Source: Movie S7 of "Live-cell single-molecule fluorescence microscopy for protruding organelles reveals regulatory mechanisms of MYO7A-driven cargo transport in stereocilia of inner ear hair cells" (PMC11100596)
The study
The authors use a dual-view light-sheet microscope (diSPIM) to image single myosin molecules in stereocilia, the F-actin-based protrusions on the apical surface of hair cells, in explanted vestibular sensory epithelia from neonatal mice, and compare different ways of dimerising or anchoring the motors.

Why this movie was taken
It tests a MYO7A motor-and-neck fragment (MYO7A-HMM) anchored to the plasma membrane. A P2 vestibular hair cell co-expresses HaloTag-MYO7A-HMM-FRB and the membrane protein IL2Rα-EGFP-FKBP; 500 nM AP21987 links the two. Sparse labelling with 0.3 nM JFX554 HaloTag ligand makes individual molecules visible as puncta. One panel, inverted greyscale (dark = JFX554 signal); EGFP is not shown. Single plane, 100 ms exposure every 300 ms, 0 to 53.7 s at 37 °C. Scale bar 5 µm. Any magenta circles are the authors' marks on selected molecules.

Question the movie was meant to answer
How do single MYO7A-HMM molecules behave over time in stereocilia when anchored to the plasma membrane?

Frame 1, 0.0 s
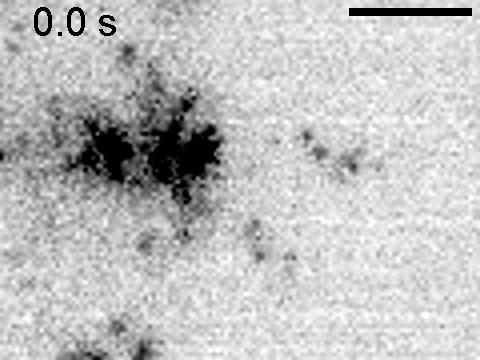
The system is the hair bundle of a neonatal vestibular hair cell. Each stereocilium is a membrane-wrapped core of parallel actin filaments, with barbed ends at the tip, so a barbed-end-directed motor such as MYO7A would step tipward. From other work, full-length MYO7A uses its tail to bind partners and helps tension the tip links that gate mechanotransduction. Here the HMM fragment keeps the motor and neck but lacks the cargo-binding tail. AP21987 instead couples its FRB to FKBP on IL2Rα, a membrane protein. Tethering should hold the motor close to the actin core, where it could rebind after detaching rather than escape into the cytoplasm. The test is whether a membrane anchor alone supports directed travel, or whether molecules diffuse, stay bound or are lost.

At the start, labelled MYO7A-HMM is concentrated in a dense, saturated mass, probably the cell body or apical region, where single molecules cannot be resolved. Roughly 2 to 5 µm beyond it lie a few faint, separate puncta, some in short oblique rows, as expected for sparse molecules along stereocilia. With EGFP not shown, the stereociliary outlines are inferred. One exposure cannot distinguish walking motors from stationary or diffusing ones, nor prove that each punctum is a single, membrane-linked molecule.

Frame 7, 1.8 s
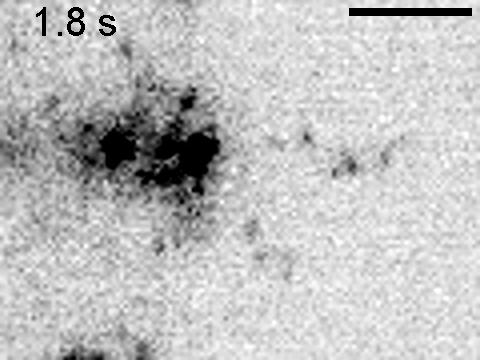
Within the bundle, some MYO7A-HMM molecules stay put while others come and go, with no clear tipward run yet. A punctum on the side of the bundle nearer the dense mass, a brighter one about 2 µm beyond it, and two in the lower row all remain within a few tenths of a micrometre of their starting places, though their signal flickers. These are probably held on actin, or confined locally by the membrane.

A punctum between the first two is gone by 0.3 s, just as signal appears beside the brighter one. A roughly 1 µm hop would be far too fast for stepping by this slow motor, so diffusion, or loss of one molecule and arrival of another, fits better. Farther out, faint signal becomes clearer from 0.9 s and is elongated by 1.8 s, perhaps from movement during the exposure. In vitro, mammalian MYO7A is slow enough that walking would hardly show in 1.8 s, so stationary puncta could still be stepping.

The dense mass changes outline continually, suggesting a mobile intracellular pool.

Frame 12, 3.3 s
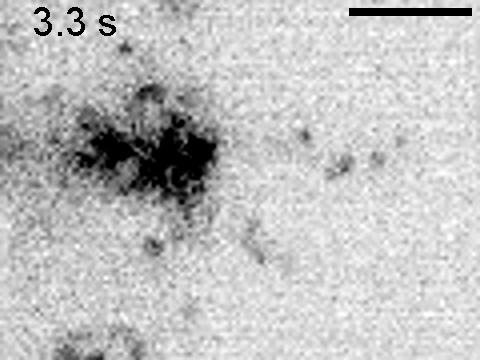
Membrane-anchored MYO7A-HMM is still mostly retained, but the outermost signal makes one fast excursion out and back. It lies near its starting place at 1.5 s, about 0.7 µm farther out at 1.8 s and 1.2 µm out at 2.1 s, stays thereabouts to 2.7 s, and by 3.3 s is close to where it began, with a second spot about 1 µm beyond. If this is one molecule it covered about 2 µm/s in both directions, which fits diffusion along the membrane of one stereocilium and is far too fast for stepping. Neighbours brightening in turn remain possible, because the signal is lost at 3.0 s.

The punctum nearest the dense mass dims around 2.7 s and then reappears in essentially the same place, so it probably stayed bound and its signal fluctuated. The brighter signal beyond it persists as one or two lobes, shifting at most about 0.3 µm and not tipward, which fits local wobble or two molecules exchanging brightness.

In the lower row, two puncta still separate at 3.0 s give way to a faint streak joining them. A molecule diffusing along the membrane could smear this way, whereas slow stepping could not, but one dim frame is weak evidence.

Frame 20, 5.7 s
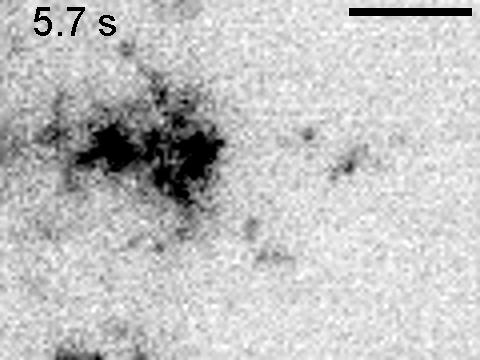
Membrane-anchored MYO7A-HMM now appears to behave in two ways: several molecules stay at fixed sites while others pass through quickly. In the lower row, MYO7A-HMM keeps two positions, and a third about 1 µm farther out becomes clearer and recurs through 5.4 s. Recovery at the same sites suggests actin binding or local confinement, and weakens my reading of the 3.3 s streak as diffusion; overlapping dim signals explain it as well. The second and third signals blur together again at 5.7 s.

Around 4.2 s, faint MYO7A-HMM signal fills the gap between the dense mass and its nearest punctum, breaks into spots at 4.5–4.8 s, and is gone by 5.4 s, while the punctum remains. Such brief, micrometre-scale changes fit diffusing molecules that fail to engage actin for long, though I cannot link the spots into one track. The brighter, elongated signal persists; the farthest ones fade. No molecule makes a clear tipward run, but slow walking could still be hidden over 2.4 s.

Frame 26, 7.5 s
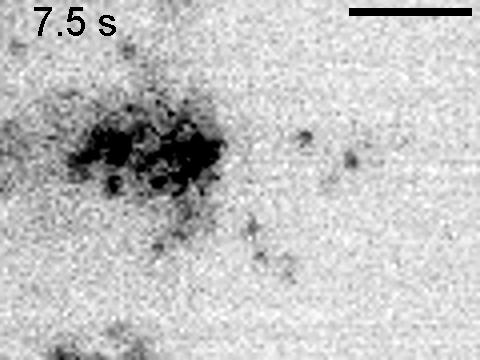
Membrane-anchored MYO7A-HMM is still mostly retained at fixed sites. In the lower row, the two puncta nearest the dense mass stay within about 0.2 µm of their earlier positions, and by 7.5 s the second and third signals are separate again. This supports overlap, rather than one molecule sweeping between them, as the cause of the earlier blur. If each site has held the same molecule since the start, sustained travel above roughly 40 nm/s is unlikely there, though slower stepping could still be missed.

The third site behaves more loosely: it wanders by a few tenths of a micrometre, brightens sharply at 6.9 s, then fades. A second molecule visiting briefly would explain this, as would dye or focus fluctuation. Beyond the upper punctum, which flickers in place, the elongated signal becomes a compact spot by 7.2–7.5 s, with only faint signal left on its nearer side at 7.5 s. Probably one of several neighbouring molecules left or went dark; no tipward run is evident.

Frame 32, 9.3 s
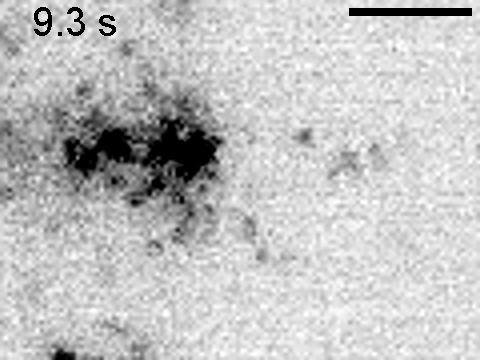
Membrane-anchored MYO7A-HMM still combines lasting retention with fleeting visits. The upper punctum and the second in the lower row dim and recover within about 0.1–0.2 µm of their places, so these sites still show no net tipward travel. The first lower-row punctum also recurs, but is smeared into a short arc at 9.3 s.

A distinct MYO7A-HMM spot appears at 9.0 s, between the dense mass and that first punctum, about 1.2 µm from it, and is gone by 9.3 s. Arrival and loss this fast suit a diffusing molecule that failed to engage actin for long, not a slow stepper. The arc could be the same molecule moving outward, but one frame cannot link them.

Farther out, the compact spot of 7.5–7.8 s spreads at 8.1 s and partly re-forms; another spot lies about 1 µm beyond it at 9.0–9.3 s. Diffusion or neighbours fluctuating in brightness fits better than walking, since the first site keeps signal throughout.

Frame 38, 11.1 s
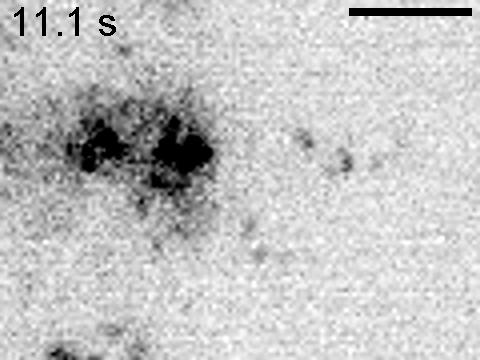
Membrane-anchored MYO7A-HMM remains mostly retained. The upper punctum and the first two in the lower row flicker and change shape but stay within about 0.2 µm of their places. The arc seen at 9.3 s shrinks back to the first lower-row site, leaving no extra molecule there, so a visitor that did not stay fits better than a new actin-bound one.

If the same molecules have held these sites for 11 s, net travel must be below roughly 20 nm/s. In vitro, MYO7A can be slower still, so true stalling is not shown.

Beyond the upper punctum, the next signal keeps a brighter spot with a fainter one about 0.7 µm baseward, which favours two neighbouring molecules. The farthest signal blurs outward by up to about 1 µm between 9.3 and 10.2 s, then is clearest near its starting place again at 10.8 s. That speed and reversal suit membrane diffusion or separate molecules flickering, not processive tipward stepping.

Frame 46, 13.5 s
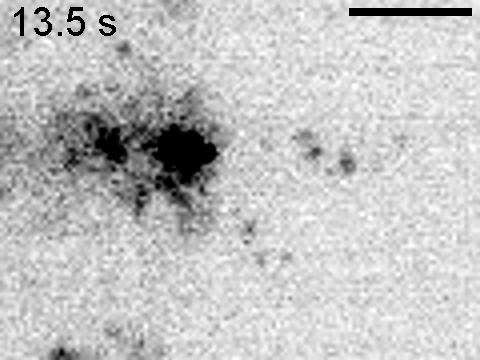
Membrane-anchored MYO7A-HMM shows a clearer mixture here: some molecules hold their places while at least one probably moves between them. Two or three signals alternate along the line from the upper punctum to the bright spot beyond it. The upper signal has two lobes at 12.3 s, an extra spot sits just baseward of the bright one at 12.6 s, and another lies in between at 13.2 s. By 13.5 s the inner spot is closer to the upper punctum.

If this is one molecule, it covers about 0.8 µm outward in 0.3 s, then returns within a second, which fits one-dimensional membrane diffusion along a stereocilium and not slow stepping. Neighbouring molecules blinking in turn cannot be excluded.

In the lower row, the first two puncta persist near their places, and the third recurs about 1 µm from the second by 12.3–13.5 s, supporting repeated retention there. The dense mass becomes more compact nearest the bundle. Since IL2Rα is a membrane protein, some of this pool might be on intracellular membranes, but saturation hides individual motion.

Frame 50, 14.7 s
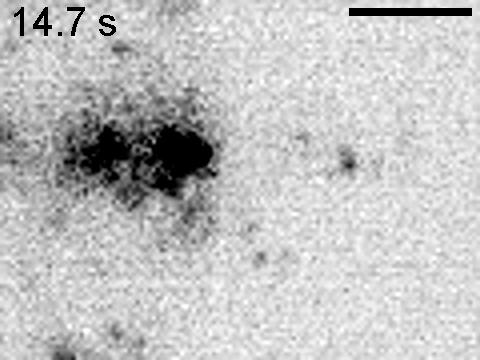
Membrane-anchored MYO7A-HMM gives another probable case of fast movement past molecules that stay put. The molecule seen between the upper punctum and the bright spot hardly moves from 13.5 to 13.8 s. By 14.1 s its signal is instead a smear about 0.5 µm farther out, beside the bright spot, and at 14.4 s no separate signal remains. If this is one molecule, it shifted at well over 1 µm/s, so the outward direction is no evidence for walking. A brief pause followed by diffusion along the membrane fits better. It may then have merged with its neighbour's signal, left or gone dark; nearby molecules blinking in turn remains possible.

The molecules on either side keep their places throughout, although the upper one is faint at 14.7 s. In the lower row, the second punctum holds within about 0.1 µm while the first dims and the third nearly disappears. Dimming in place suggests loss or dye fluctuation rather than departure by stepping.

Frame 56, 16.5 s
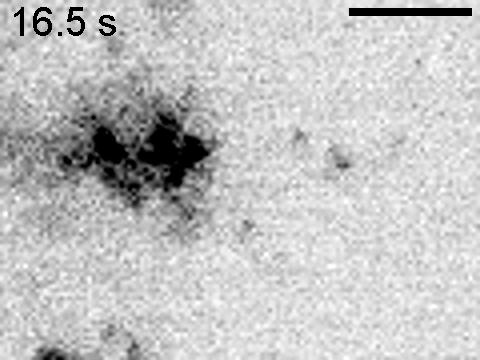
Membrane-anchored MYO7A-HMM keeps its established sites. The second lower-row punctum is clear until 15.3 s, somewhat weaker in place through 16.2 s, and almost gone at 16.5 s, with no outward track. One dark frame after roughly 16 s of near-constant occupancy does not show that the molecule has left: dye fluctuation or a slight focus change could hide it for 0.3 s. Bleaching or detachment followed by rapid diffusion would look the same at first; stepping away would not.

The upper MYO7A-HMM molecule brightens at 15.3–15.6 s, dims, and remains at its site, so its faintness at 14.7 s was not departure. By 16.5 s this molecule, the brighter signal beyond it and the first lower-row punctum all lie about 0.1–0.2 µm baseward. The dense mass and signal in the neighbouring cell shift by the same amount, so the whole tissue drifted; this was neither backward stepping nor movement of the hair bundle alone. The drift sets a limit on how small a walking displacement could be recognised. The farthest signal returns only faintly and intermittently.

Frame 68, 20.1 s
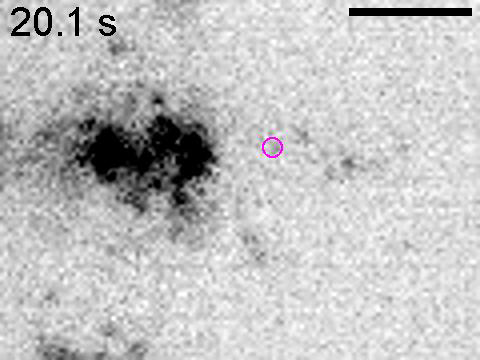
Membrane-anchored MYO7A-HMM loses one long-held molecule here and gains a newly marked one. The first lower-row punctum, at its place since the start, keeps its strength to 19.8 s and falls to background within one frame at 20.1 s, leaving only weaker signal about 0.5 µm outward. So abrupt a loss, with no track leading away, fits bleaching, a dark dye state or release into fast diffusion. Stably bound HaloTag-actin vanishes just as suddenly in the study's own control.

The other event is a molecule circled from 18.6 s, about 2 µm beyond the dense mass. It barely moves until 19.5 s, then lies about 0.4 µm farther out from 19.8 s. The tissue moves by less than 0.05 µm between those frames, so sway is a poor explanation. The authors mark such molecules as making stepwise, directional movements toward the tip. A bound pause, then release, a slide along the membrane and rebinding fits the speed, over 1 µm/s; walking does not.

The second lower-row site is occupied again by 16.8 s, so its dark frame was probably dye fluctuation. Extra bright signal lies about 0.5 µm beyond it at 18.9 s and back at the site by 19.2 s, which favours diffusion or two molecules flickering.

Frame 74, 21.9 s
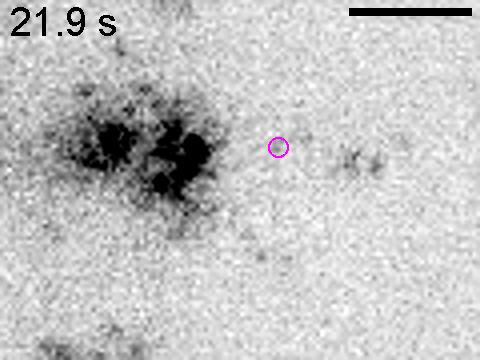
Membrane-anchored MYO7A-HMM shows another hold followed by a small shift. The circled molecule stays within about 0.1 µm from 20.1 to 20.7 s, brightening and dimming near background, then lies about 0.2–0.3 µm farther out by 21.0–21.6 s; its mark follows at 21.6 s. Counting the earlier 0.4 µm jump, this is a second outward displacement separated by a pause. The tissue drifts by only a few hundredths of a micrometre over this time and the bright site does not move, so sway does not explain it. Directed travel therefore becomes a little more plausible, but repeated binding between diffusive hops still fits, and at this brightness the position is uncertain by about 0.1 µm.

Beyond the persistent bright signal, another MYO7A-HMM spot becomes clear abruptly at 21.0 s and stays about 1 µm tipward through 21.9 s. The bright site keeps its own signal, which favours arrival or recovery of a second molecule over departure of the first. In the lower row, the second and third sites recur about 1 µm apart, supporting repeated local retention, while the first stays empty apart from weaker signal about 0.5 µm outward of it.

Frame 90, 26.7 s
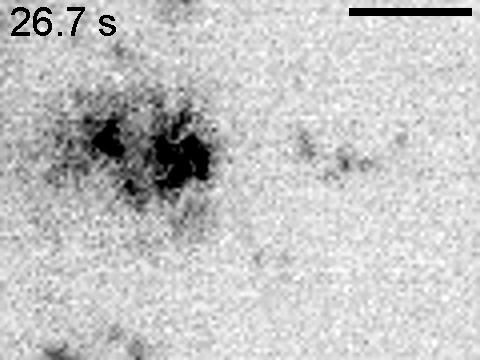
Membrane-anchored MYO7A-HMM gives its best view so far of movement in both directions. A molecule leaves the neighbourhood of the upper punctum at 22.8 s, lies about 0.9 µm outward at 23.4 s and 1.4 µm outward, close to the bright site, at 23.7 s. It is back at about 0.9 µm at 24.0 s and beside the upper punctum at 24.3 s; a spot reappears about 0.9 µm outward at 24.9 s. If this is one molecule, it moved at up to roughly 2–3 µm/s each way, as membrane diffusion along a stereocilium would produce. It repeats the excursion of 12.3–14.1 s, although neighbours blinking in turn cannot be excluded.

The outer member of the bright pair also moves the wrong way for a walk. It holds its place to 25.2 s, then lies about 0.5 µm baseward from 25.5 s and stays there to 26.7 s. A held molecule that hops baseward shows that such jumps are not all tipward.

The circled molecule stays within about 0.1 µm to 23.7 s, barely above background, and is then unmarked: it pauses and is lost through bleaching, a dark dye state or release. The farthest signal stays within about 0.2 µm, suggesting longer binding. The second and third lower-row sites recur but dim.

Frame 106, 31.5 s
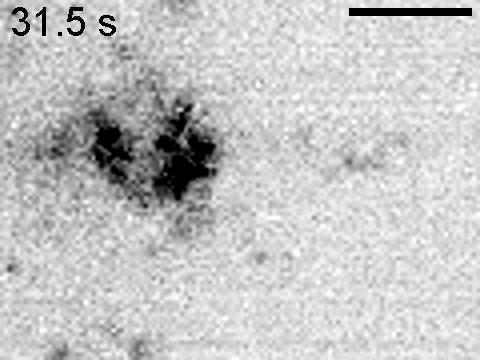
Membrane-anchored MYO7A-HMM gives another abrupt outward jump. A molecule circled at 27.0 s, about 1 µm baseward of the upper site, is gone from there at 27.3 s, when the authors' mark has moved about 0.9 µm outward, next to the upper site. They mark such molecules as stepwise, directional movers. At roughly 3 µm/s this cannot be walking; release, a slide along the membrane and rebinding fits. The upper site already held signal at 27.0 s, however, so the newcomer cannot be told from the resident, or could simply have vanished.

The signal at the mark then dims at 28.2 and 28.8 s, when a spot lies about 0.7–1 µm farther out, and is back in place by 29.1 s. A brief excursion and return by one molecule would explain this, as would dye fluctuation beside a passing neighbour. If one molecule has held the upper site throughout, its net travel averages no more than roughly 10 nm/s.

Farther out, the bright site and the farthest one keep recurring about 2 µm apart, and fainter MYO7A-HMM signal lines the gap between them from 27.6 s to about 30 s. In the lower row, the second site fades around 30.0–30.6 s and recovers in place, while the third becomes faint.

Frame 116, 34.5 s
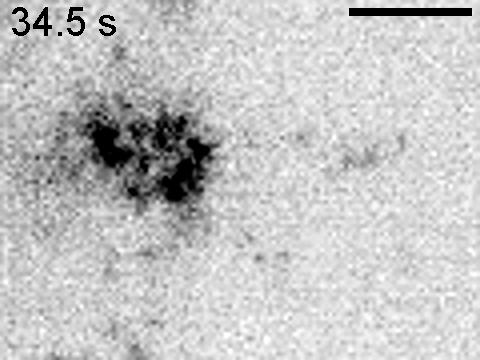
Membrane-anchored MYO7A-HMM again returns to established sites rather than progressing tipward. The upper molecule, dim at 31.5 s and down to about half its usual strength at 31.8–32.1 s, recovers in place by 32.4–33.6 s. It is briefly drawn out at 33.9 s, but stays centred within about 0.2 µm. It never quite reaches background, and its scatter in brightness resembles that of stably bound HaloTag-actin in the study's control, so dye or focus fluctuation while bound is more likely than repeated refilling.

At the bright site, MYO7A-HMM signal weakens at 33.0 s, and its strongest part then lies roughly 0.8 µm farther out by 33.9 s. Signal occupies both positions at 34.5 s, which favours two neighbouring molecules alternating in brightness, or local diffusion, over one walking motor. The farthest site still recurs without net advance.

In the lower row, the second site fades and recovers in place, and by 34.5 s the third is visible again about 1 µm farther out, supporting repeated retention at these positions. The first site has not refilled; the faint signal nearby lies about 0.5 µm outward of it.

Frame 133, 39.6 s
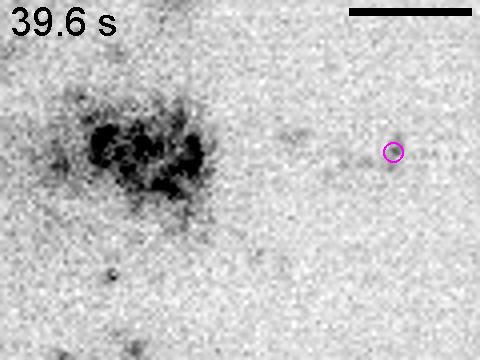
Membrane-anchored MYO7A-HMM makes its clearest tipward move here. A molecule appears abruptly at 36.9 s just tipward of the bright pair, is circled there, and holds its place to 38.7 s. At 39.0 s its mark lies about 0.6 µm farther out, where signal rises from near background in the same frame and is stronger still by 39.3–39.6 s, while the starting point fades. The tissue drifts by less than 0.05 µm meanwhile. Covering that distance in one 0.3 s frame is too fast for this slow motor to walk. Release from actin, a slide along the membrane and recapture fits better. A weaker neighbour about 0.7 µm from the end point, present since 36.9 s, leaves some room for a switch between molecules. With the move at 19.5–19.8 s, this makes an outward bias between pauses worth considering, but tracks selected by the authors as directional cannot establish it.

At 38.7–39.3 s a separate MYO7A-HMM spot lies about 1 µm beyond the upper site, in the gap crossed by earlier visitors, and is gone by 39.6 s. Other sites recur: the second lower-row one fades and recovers in place, while the third reappears only briefly. A spot beside the dense mass, away from the followed rows, stays fixed from 35.1 s, so retention may not be specific to stereocilia.

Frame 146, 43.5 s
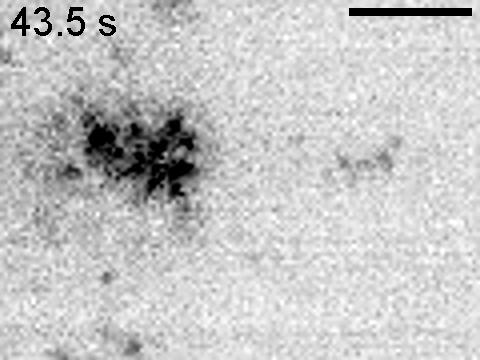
The MYO7A-HMM molecule that moved at 39.0 s now appears to stay put. Its mark shifts about 0.3 µm farther out by 40.2 s, holds to 40.8 s and is gone by 41.1 s, but little signal lies inside it. The strongest signal in those frames remains roughly 0.4 µm baseward of the mark's earlier position-to-tip path end, close to where the molecule arrived at 39.0–39.9 s. The last marked step is therefore doubtful, and tissue drift over it is only about 0.05 µm.

Apart from a dip at 41.1–41.4 s, MYO7A-HMM signal at the arrival place persists through 43.5 s, where little had been seen before 39 s. Retention after an abrupt tipward relocation is thus better supported than continued advance. The mark's final position lies near the farthest site, which has held signal since the start, so a neighbour may account for it. By 43.5 s several faint signals line the outer 2 µm of this path, so switching between neighbours remains an alternative.

A separate spot lies about 0.5–0.9 µm beyond the upper site at 39.9–40.8 s, probably another diffusing visitor, and the upper signal then nearly fades. The second lower-row site recurs until 42.3 s, then dims in place. The spot beside the dense mass nearly vanishes and recovers locally, another case of signal fluctuation mimicking release.

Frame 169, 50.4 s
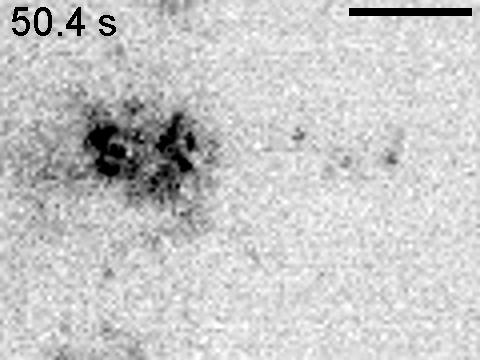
Membrane-anchored MYO7A-HMM is still held at recurring sites rather than carried tipward. The upper signal, nearly lost earlier, is back in place by 44.7 s, flickers, and is clear at 49.2–50.4 s, about 0.2–0.3 µm from its faint 43.5 s position. Dye or focus fluctuation while bound, or refilling of one site, explains this better than stepping.

Farther out, the inner site keeps its place. The outermost MYO7A-HMM makes a quick apparent excursion: its strongest signal lies about 0.5 µm baseward at 46.8 s, is back at its usual place at 47.1 s, about 0.7–0.9 µm beyond it at 47.4 s, and back near it by 47.7 s. It is stretched along its path at 48.0 s and compact at 50.4 s. Movement this fast and reversible fits short membrane diffusion, or neighbours alternating in brightness, not a run. The second lower-row site recurs only weakly.

Beside the dense mass, the fixed spot persists, while a second spot about 2 µm from it at 46.8 s is gone by 48.0 s, so lasting and fleeting molecules occur there too. The dense mass splits, rejoins and splits again, as expected of a mobile, probably intracellular pool.

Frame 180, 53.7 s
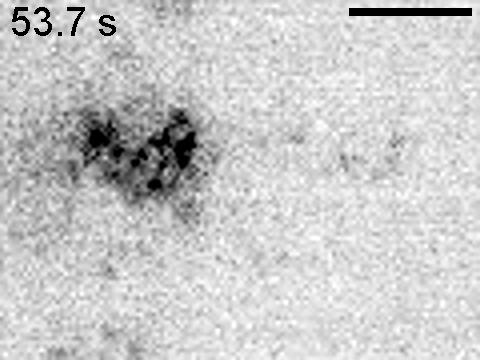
Membrane-anchored MYO7A-HMM ends the movie as it has mostly behaved: recurring at established sites, with no smooth tipward run. The upper signal fades by 51.0 s, returns in place by 52.2–53.1 s and is faint again at 53.7 s. If one molecule has held this site throughout, net travel averages below roughly 10 nm/s, so slow stepping masked by tissue drift or refilling of the site remains possible.

The inner site persists. At the outer end, the place reached at 39 s is still occupied; the strongest signal lies about 0.5 µm baseward of it at 51.0–51.3 s and is back by 51.6 s. Two outer MYO7A-HMM signals about 0.7 µm apart then alternate: the brighter one at 50.4 s weakens as its neighbour becomes stronger by 53.7 s. Both were already present around 50.4 s, which favours separate molecules over one walker.

In the dense mass, bright foci rearrange within 0.3–0.6 s while two main lobes endure, suggesting mobile molecules within a stable compartment. Overall, membrane anchoring appears compatible with long retention, brief diffusion and occasional abrupt tipward relocations, which the authors mark as stepwise, directional movement. This cell gives no convincing evidence that the anchor is sufficient for smooth processive transport.

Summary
MYO7A is a barbed-end-directed motor, so in a stereocilium it should step toward the tip. In this cell, AP21987 should link its tail-less motor-and-neck fragment to IL2Rα in the plasma membrane, keeping it near actin after it detaches. Labelled MYO7A-HMM stayed dense in a probable cell-body or apical pool, with sparse puncta beyond it, presumably in stereocilia.

The main behaviour was retention. The upper site and the bright inner site recurred within a few tenths of a micrometre from 0 to 53.7 s, despite flicker and a shared tissue drift of about 0.2 µm. The first lower-row punctum vanished within one frame at 20.1 s; the other lower-row sites faded gradually.

Other molecules appeared and vanished within a second (9.0–9.3 s) or went out and back too fast for stepping (1.5–3.3, 12.3–14.1 and 22.8–24.3 s), suggesting membrane diffusion. Three circled molecules shifted outward: about 0.7 µm in pauses and hops from 18.6 s, 0.9 µm in one frame at 27.0–27.3 s, and 0.6 µm in one frame at 39.0 s. The last was followed by signal at the new place, with dips, to the end. Both the pool and the puncta dimmed overall, as expected if bleaching contributes.

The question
The movie answers this partly. Membrane-anchored MYO7A-HMM mostly remains at, or returns to, fixed sites, with transient visitors between them. The upper and bright sites at 0.0, 16.5, 34.5 and 53.7 s show retention; 12.3–14.1 and 22.8–24.3 s show the probable visitors. The authors mark the circled molecules as making stepwise, directional movements toward the tip. In these frames each shift takes 0.3 s or so, over 1 µm/s at the larger jumps, against roughly 10–20 nm/s for dimerised mammalian MYO7A in vitro (PMC12125552). Release, a slide along the membrane and rebinding farther out fits better than continuous walking, and tissue drift is too small to explain the jumps. Switching between neighbours remains possible, especially at 27.3 s and after 40 s, and baseward hops also occur (25.5 s). Flicker, unseen stereociliary outlines and a single plane prevent firm conclusions. Retention alone need not reflect the anchor: spot patterns persist about as well in what is probably the study's movie of undimerised, unanchored MYO7A-HMM. Slow stepping is not excluded.

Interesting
1. MYO7A-HMM recurs at the same sites, notably the upper one, after dimming to about half (31.5–33.6 s). One bound molecule may fluctuate, or a preferred site may refill. Brightness scatter like that of stably bound HaloTag-actin favours fluctuation, but the cause is uncertain. Two-colour sparse labelling would reveal replacement, and a motor mutant unable to bind actin would test whether retention needs actin.

2. The circled shifts run outward between pauses, and the one at 39.0 s is followed by lasting occupancy. A directional bias would mean anchored motors rebind preferentially tipward, but the marked tracks were chosen for direction and unmarked hops go both ways, so confidence is low. Unselected tracking against stereociliary outlines, with and without AP21987 and with an ATPase-dead motor, would test this.

3. The dense MYO7A-HMM pool rearranges continually, yet keeps main lobes while dimming and becoming patchier by 53.7 s. Mobile molecules may occupy a stable compartment, perhaps intracellular membranes carrying IL2Rα. Rearrangement is fairly clear, its location a guess, and bleaching could explain the dimming. Imaging EGFP with organelle and cuticular-plate markers would locate the pool, and photoactivating it would show whether it supplies stereocilia.

